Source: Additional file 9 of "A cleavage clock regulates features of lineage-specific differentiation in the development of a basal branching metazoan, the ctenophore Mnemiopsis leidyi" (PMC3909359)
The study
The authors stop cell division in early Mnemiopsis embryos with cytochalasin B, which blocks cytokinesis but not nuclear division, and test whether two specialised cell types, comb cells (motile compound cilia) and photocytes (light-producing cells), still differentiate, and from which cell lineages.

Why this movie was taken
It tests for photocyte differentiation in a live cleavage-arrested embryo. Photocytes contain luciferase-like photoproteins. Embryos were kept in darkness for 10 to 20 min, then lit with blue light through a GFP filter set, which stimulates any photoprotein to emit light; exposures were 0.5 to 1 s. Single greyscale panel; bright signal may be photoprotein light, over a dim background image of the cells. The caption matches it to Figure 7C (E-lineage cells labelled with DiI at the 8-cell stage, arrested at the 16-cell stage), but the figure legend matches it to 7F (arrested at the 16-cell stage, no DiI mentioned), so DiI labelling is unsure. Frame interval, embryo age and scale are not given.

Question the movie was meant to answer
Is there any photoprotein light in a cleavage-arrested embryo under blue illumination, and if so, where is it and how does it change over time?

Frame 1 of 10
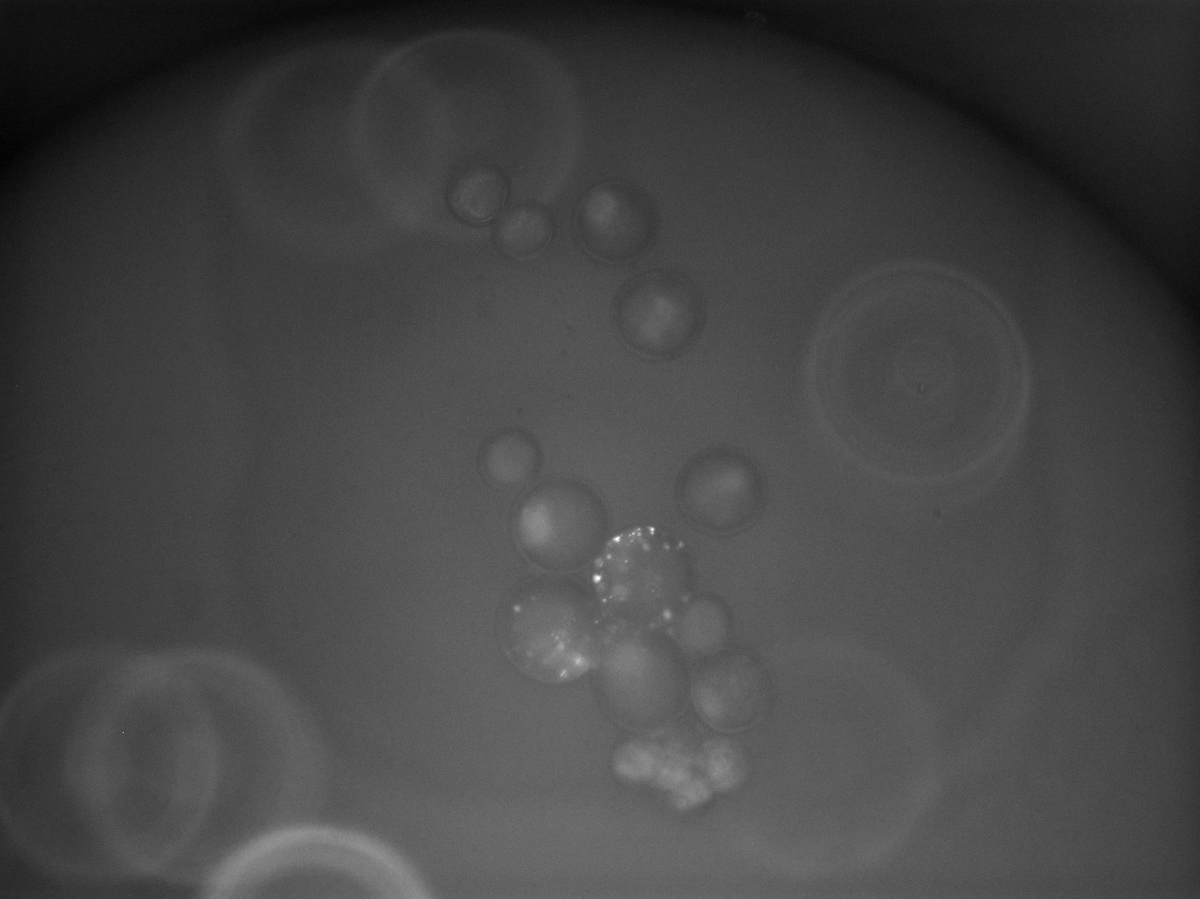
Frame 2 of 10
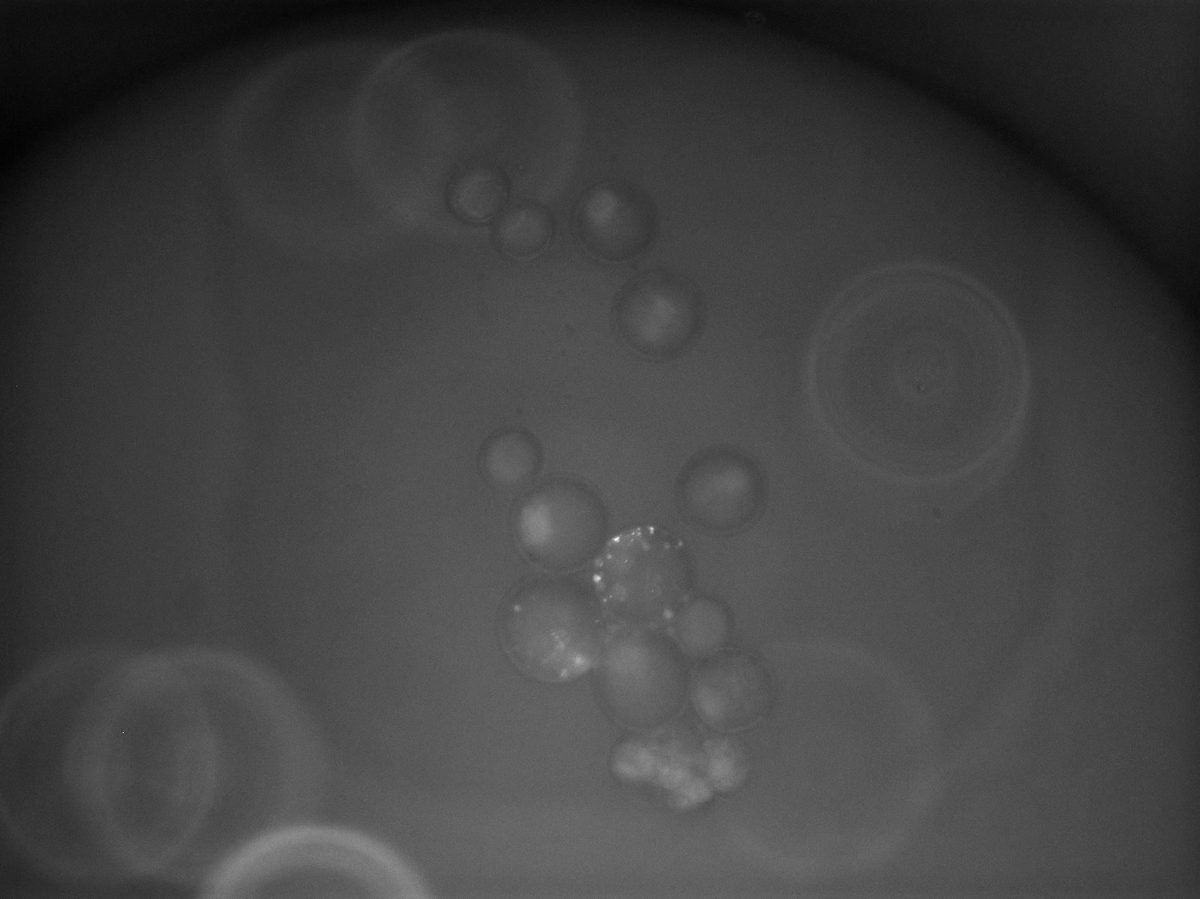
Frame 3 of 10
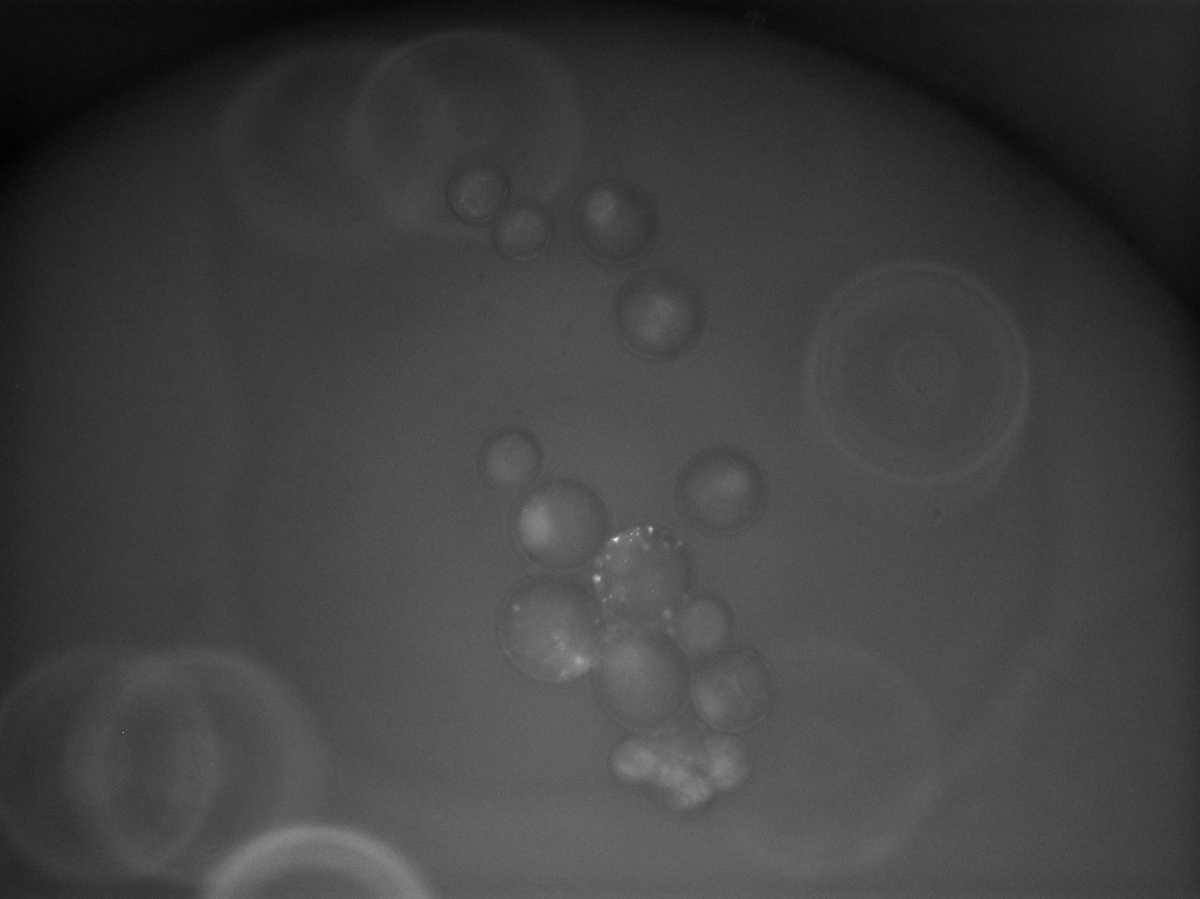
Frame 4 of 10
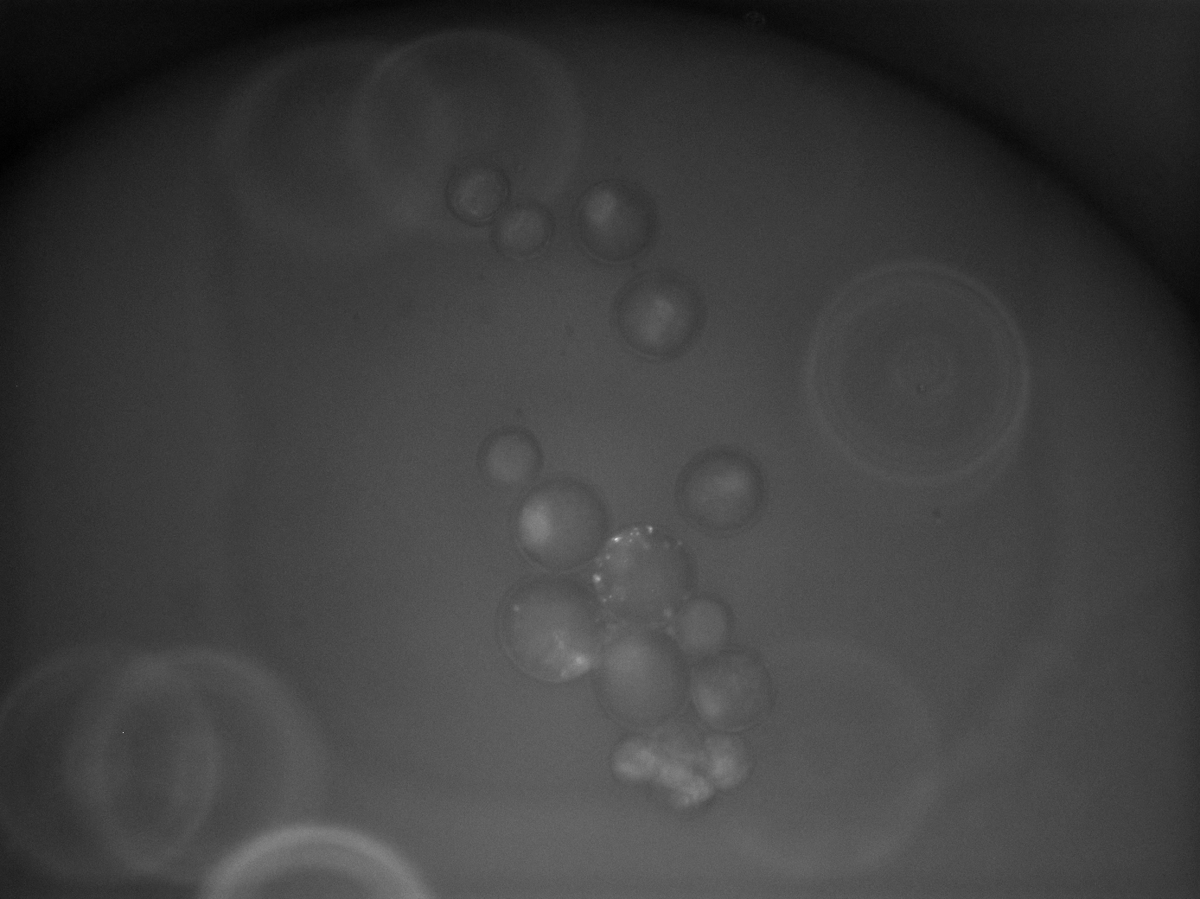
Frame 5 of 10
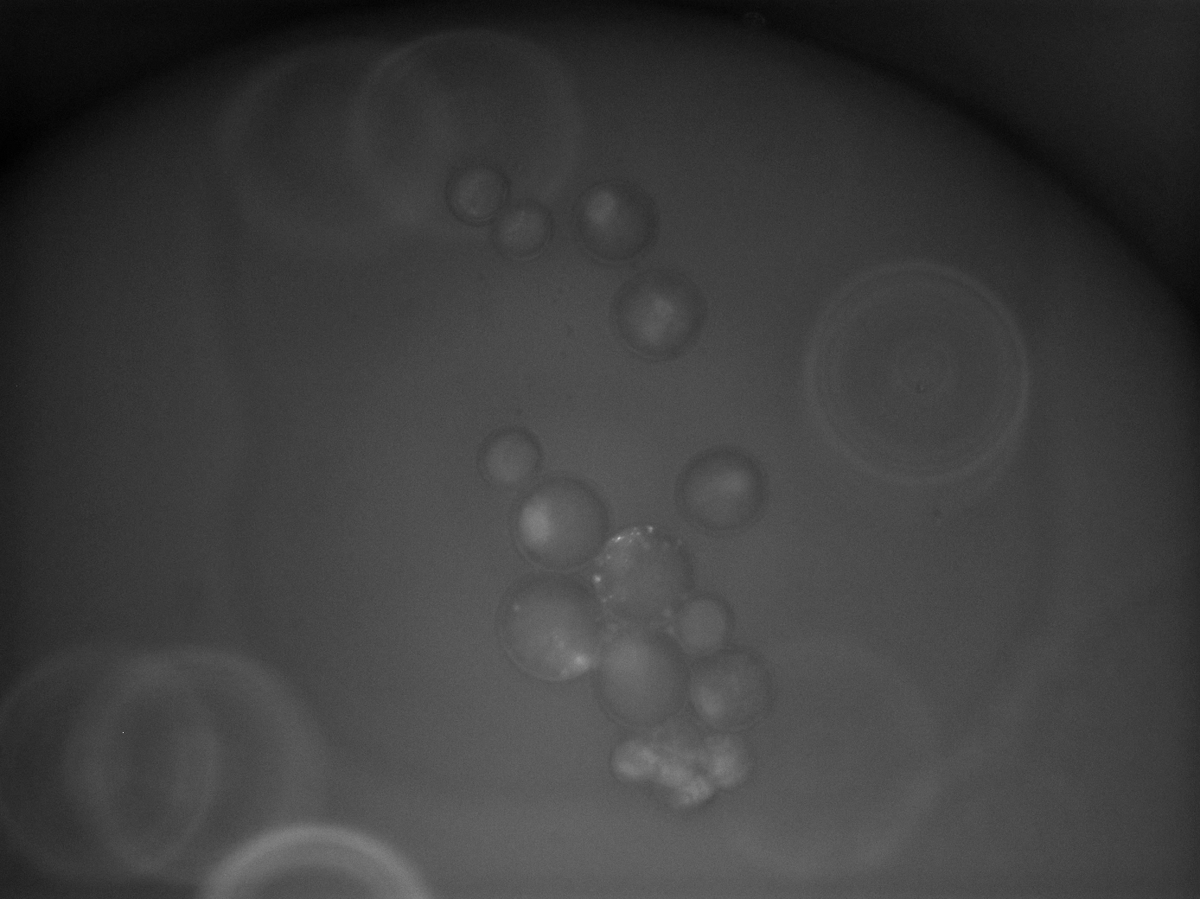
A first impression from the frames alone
Light-sensitive signal sits in discrete puncta inside undivided blastomeres and fades selectively. Seen: both cells are brightest in frame 1. Their puncta keep their positions and lose most of their signal by frames 8-9, while the medium dims only slightly and the diffuse patch in the adjacent unspeckled cell stays nearly constant. Background knowledge: a photoprotein store charged in the dark should start bright and run down or be inactivated by light. Inference: this is the best candidate for photoprotein light in an arrested cell. If so, the cell has packaged it in vesicles or cortical patches without dividing, and not spread it through the cytoplasm. Bleaching of DiI in vesicles or of pigmented granules gives the same course.

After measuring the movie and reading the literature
Glowing dots in undivided cells fade under light
In one comb-jelly embryo stopped at the 16-cell stage, two neighbouring large cells carry bright dots that stay in place and lose most of their signal over ten images under blue light; the authors already report these dots as photoprotein.

The tests that would settle cause - no excitation, recovery after renewed darkness, a calcium trigger, a photoprotein stain - cannot be run on this file. What follows separates what is seen from what is inferred.

Ctenophore photocytes normally derive from the 2M macromeres, and the movie asks whether light-producing capacity appears when cytokinesis stops at the 16-cell stage. The first reader noted two neighbouring speckled cells whose dots fade in blue light.

The observation holds, in two cells of one embryo. After registration, 25 of 26 separate spots in these cells lose more than half of their local contrast by frame 10: 15 of 15 in the upper cell and 10 of 11 in the lower, whose bright wedge keeps 51%. Most halve in two to three frames. In the adjacent unspeckled cell 0 of 4 spots do so, and 0 of 3 elsewhere, but 5 of 10 in a cluster of fragments do. Fading is therefore not strictly confined to the two cells, and the comparison spots are mostly dimmer and broader. The medium dims by 11.5% with a similar time constant, far less than the dots. Bright dots keep their place to within about 1.6 px, with small local changes beside the brightest.

The control embryo in S8 repeats the fading in 15 of 17 spots. The other two switch on late and may be flashes or particles; no event of that size occurs in the arrested embryo. No second arrested embryo was filmed this way.

The best explanation is photoprotein-related signal in photocyte-fated blastomeres. Ctenophore photoproteins are inactivated by light, and the dots resemble those in DiI-unlabelled cells of other arrested embryos. DiI is unlikely, since this field is Figure 7F, whose legend mentions none. An unrelated photolabile granule is not excluded, and the fading fragments keep it open. Emitted light cannot be separated from bleaching fluorescence. Vesicles, and the M identity of these two cells, are inference.

The source paper has the core of this. Its arrowheads in 7F mark the same two cells, it calls the signal 'green dots' in sister experiments, and its text reports bioluminescence in arrested blastomeres and specks fading within 1 to 3 s in cydippids. It gives no decay curve or account of packaging in the passages read. Photoprotein in discrete compartments of a large undivided cell has precedent in Clytia eggs. What remains is a set of numbers on two cells and an untested question about storage. The finding is real but is largely the result the authors meant to show.

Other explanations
1. Bleaching of an unrelated photolabile autofluorescent granule (about 20%). For: near-exponential loss; 5 of 10 fragment spots fade. Against: dots confined among intact cells to two; control photocytes fade similarly; dots avoid DiI-labelled cells in 7C-E. Not excluded.
2. DiI in vesicles (under 5%). For: the movie caption cites 7C. Against: the movie field is 7F, whose legend mentions no DiI; green dots lie in unlabelled cells in 7C-E; the paper says DiI masks the weak signal.
3. Lamp decay, focus or drift as sole cause (about 1%). For: the medium falls 11.5% with a similar time constant, and the group shifts 2.4 px by frame 10. Against: the loss in dots is 79-92% by cell median, and is well under way by frame 3 before the shift, while other cells' texture keeps 83-88%.
4. Within the photoprotein reading, luminescence run-down versus bleaching of photoprotein fluorescence: undecided. Two late-onset spots in S8 could be flashes, or particles landing or coming into focus. The main movie has no onset of that size (maximum rise 15 grey levels against 117 and 142 in S8); its small rises lie beside existing bright spots.

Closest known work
PMC3909359 (source, opened) is the nearest: same embryo, same two cells, same dots; fading is stated for cydippids and visible in this movie. Left as new: only the per-spot numbers and the explicit question of subcellular packaging.
PMC3570280 (opened, passages): Mnemiopsis photoprotein genes and photocyte expression; photoinhibition reversible in vivo; notes autofluorescence of spent photoprotein and no GFP. Not arrested cells in the passages read.
PMC11595719 (opened, passages): berovin loses activity in visible light; purified protein.
PMC4043110 (opened, passages): photoprotein and GFP in mitochondria of Clytia eggs, so compartmental storage in a large undivided cell has precedent, in a cnidarian.
PMC4997694 (opened, passages): ctenophore GFP-like proteins lack chromophore residues.
PMC12374965, PMC5544205: seen in search only.

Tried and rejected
Drift, focus, saturation, repeated frames and lamp decay as sole cause. Brightness versus half-time: no relation (Spearman 0.04, p=0.83). Late flashes in the main movie: none of S8 size; the small rises are beside existing bright spots. My first description of where those rises lie was wrong and is corrected here. S7 as a DiI bleaching reference: red nearly constant (103.6 to 103.1), but possibly a still overlay, so not used. Strict selectivity: rejected, because 5 of 10 fragment spots fade. Literature searches for photocyte granules, photoinactivation and later lineage work gave nothing closer than the source.

